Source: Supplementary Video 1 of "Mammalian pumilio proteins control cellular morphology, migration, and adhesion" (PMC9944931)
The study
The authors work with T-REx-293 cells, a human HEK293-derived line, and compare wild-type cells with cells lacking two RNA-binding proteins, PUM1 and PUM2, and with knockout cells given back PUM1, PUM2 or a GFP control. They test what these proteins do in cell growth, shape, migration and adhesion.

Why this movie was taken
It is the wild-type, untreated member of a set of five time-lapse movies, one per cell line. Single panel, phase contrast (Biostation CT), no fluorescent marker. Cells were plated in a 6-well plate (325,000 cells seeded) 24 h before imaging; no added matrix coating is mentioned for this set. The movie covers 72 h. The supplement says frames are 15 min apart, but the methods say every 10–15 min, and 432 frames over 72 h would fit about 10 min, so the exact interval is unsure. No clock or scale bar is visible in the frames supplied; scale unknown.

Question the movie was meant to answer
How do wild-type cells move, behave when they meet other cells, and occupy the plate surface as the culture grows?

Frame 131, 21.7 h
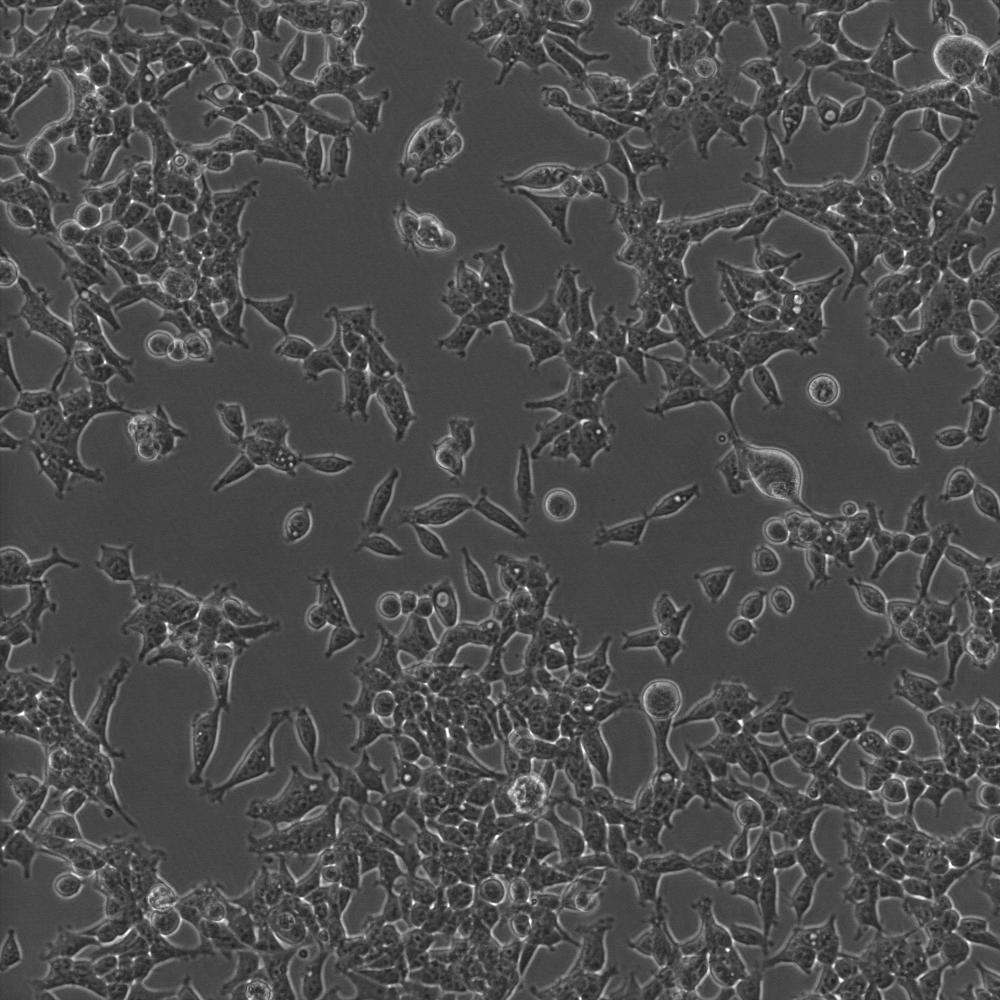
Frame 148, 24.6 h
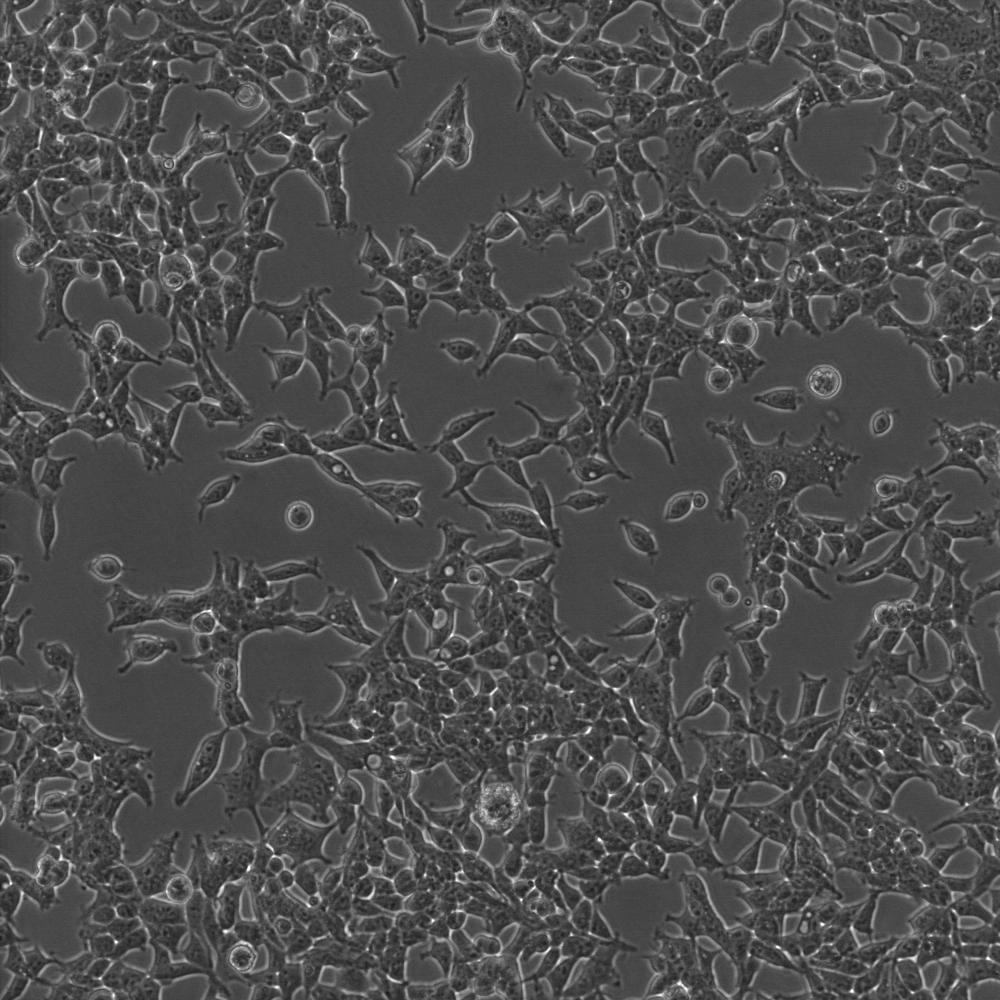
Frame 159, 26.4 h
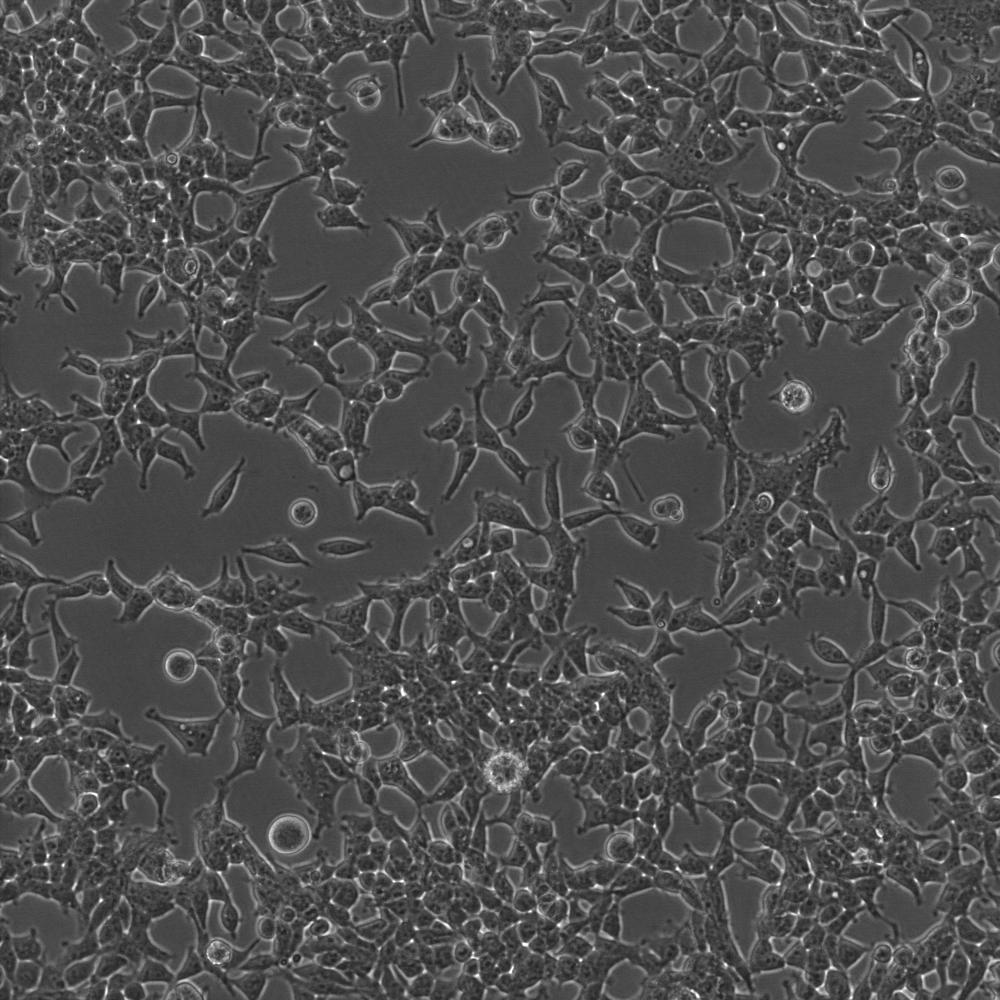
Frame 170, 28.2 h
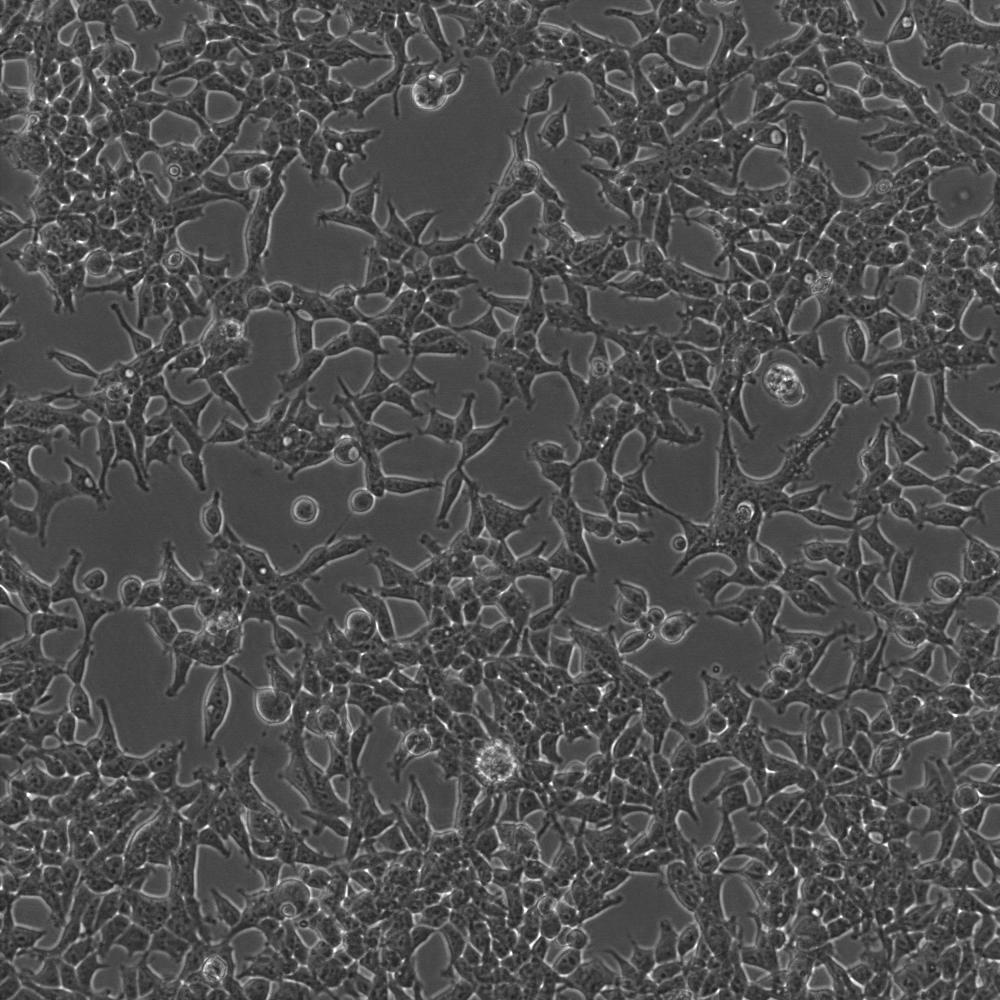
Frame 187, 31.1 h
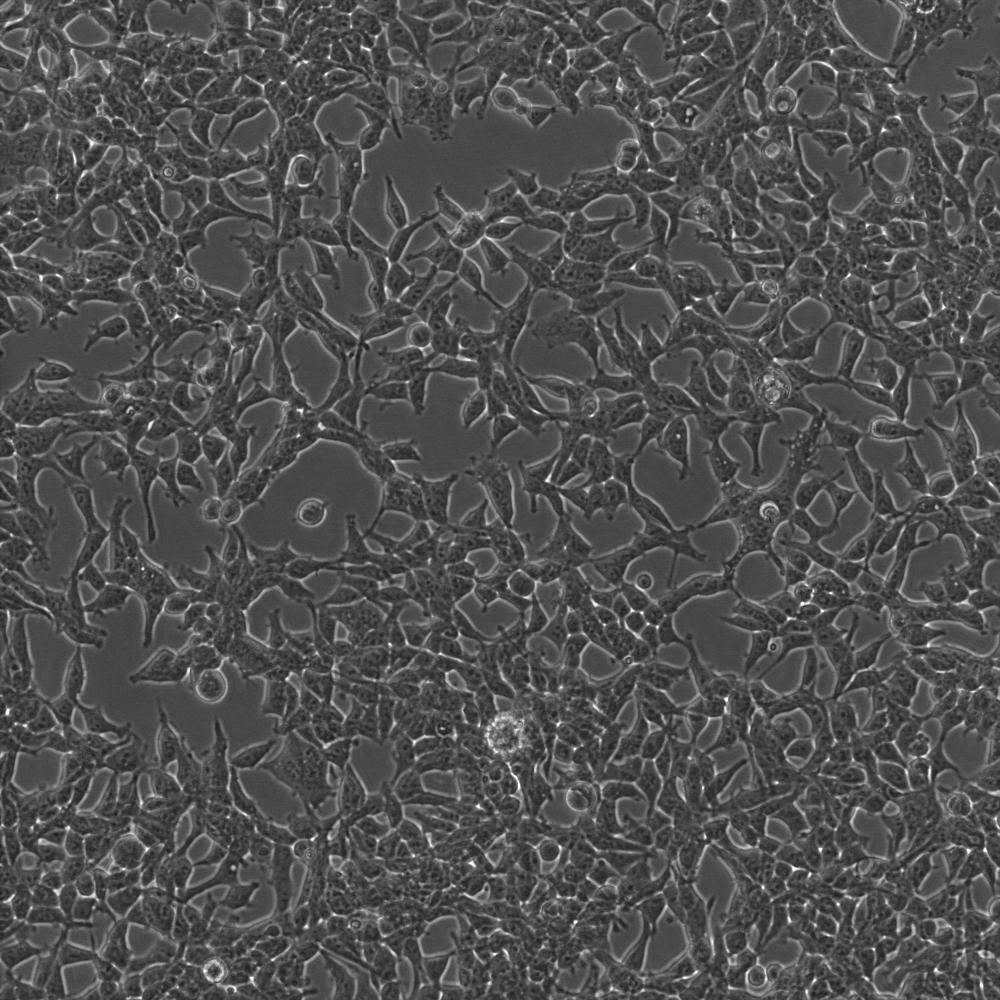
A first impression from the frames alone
Wild-type giant cells repeatedly become spheres, lobe, then respread without evident daughters. Seen: several broad cells without internal borders become smooth bright spheres, break briefly into two or more lobes, look more unified and flatten again, with no clearly separated daughters (about 21-24, 25-28, 28-31, 34-36, 40-43 and 45-53 h). Known: failed cytokinesis yields polyploid cells, and PUM dosage has been tied to chromosome stability through the NORAD RNA. Inference: these are attempted divisions with multipolar or regressing furrows. If so, the baseline line already contains a polyploid subpopulation that could bias cell size, shape and adhesion comparisons with the knockouts. Reversible contraction with large blebs is the main alternative.

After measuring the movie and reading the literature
Some giant HEK cells seem to fail division
In one movie of ordinary HEK293-derived cells, 4 of 12 oversized round-ups that were followed ended with the cell pinching into lobes and then flattening again as one apparent cell, which looks like failed division, although no DNA or membrane label was used to prove it.

The tests that would prove failed division, labelled DNA, labelled membrane and ploidy, cannot be run on these phase-contrast movies. What follows is what the outlines show, and what I infer from them.

Wild-type T-REx-293 cultures contain a minority of broad, flat cells, some of which round up. In 4 of 12 large-sphere events that I inspected, the cell became a smooth sphere, broke into lobes and respread inside a single outline. The best is an isolated cell near (664,700): flat at frame 124, a sphere at 130-136, a straight line across its middle at 136, lobed at 137-138, one body by 139-141, and one flat cell at 143-149. The others are at (760,460), (870,36), which later shows at least two nucleus-like bodies in one cell, and (66,362), whose late outcome is partly hidden. There are no repeated frames and only small jitter.

The first reader's claim must be narrowed. Four events are ambiguous, two show bordered bodies consistent with daughters, and two are vacuolated cells without a convincing furrow. The events were hand-picked, so 4 of 12 is not a frequency. No cell was followed through two rounds: repetition is across cells only. My automated measures also failed to help. Ring counts show no clear separate giant class, and durations by size do not separate giants cleanly, because the small class was contaminated with dead-looking bodies.

A long smooth sphere phase ended by one abrupt lobing is the usual shape of mitosis and cytokinesis (established knowledge). Sphere radii of 18-24 px against about 10 px in one ordinary division imply several-fold greater volume. I infer polyploid or multinucleate cells attempting division, with furrow regression in some. Full division with hidden borders remains the main rival.

In the companion movies I found one clear sequence in the PUM2 rescue and one probable one in the knockout; windows in the other two showed none. These examples carry no rate and do not test a PUM or NORAD cause.

The passages of the source paper I read use the movies for contact and empty area; Fig. 4 and the supplementary legends do not show failed division. Other figures were not opened. The phenomenon is known: labelled giant cancer cells undergo multipolar endomitosis and nuclear division without cytokinesis. What is left as new is an unlabelled instance in this untreated line, useful as a caution for per-cell measurements.

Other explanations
Complete (bipolar or multipolar) division with daughters edge to edge and borders lost in phase contrast: likely for (256,686) and (78,238), possible for the four ambiguous events; about 20% as the explanation of all. Flat HEK islands look seamless early in this movie, which makes this serious. Reversible non-mitotic contraction with blebs: fits (430,110) and (640,158), poorly fits smooth spheres with one abrupt lobing; about 5% for all. Multicell islands contracting together, or daughters fusing after division: fits some early large rings; fusion not excluded. Death: excluded where the cell respreads. Drift, focus or splicing: not supported. A PUM or NORAD cause: untested, no rates by genotype.

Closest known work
PMC9957731 is the nearest and the only one opened, by passages: time-lapse of polyploid giant cancer cells with H2B/tubulin reporters, multipolar endomitosis and nuclear division without cytokinesis. Same: giant cells enter mitosis and stay undivided. Different: ovarian carcinoma organoid model with labelled nuclei and spindles. Not opened, abstracts or openings only: PMC6721694 (heat-induced polyploid cells dividing multipolarly), PMC4891019 (asbestos-induced cytokinesis regression and multinucleation), PMC13325660 (spontaneous multipolar mitosis); PMC6677556 and PMC4947167 (NORAD-PUM and genome stability; context only). Left as new: only the instance, unlabelled and in untreated T-REx-293 cells; no paper on it found in four searches.

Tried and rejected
Size-class durations were rejected as mitotic durations because the small-class strips were dead-looking round bodies. Automatic large-ring counts across movies were rejected as rates because early colonies and debris also trigger them, the detector was not run on Video 4, and densities differ. A clean automated normal-mitosis control was not obtained; the ordinary division used for comparison was found by eye. The PUM/NORAD link was not tested. The vacuolated events (430,110) and (640,158) were dropped from the supporting set.

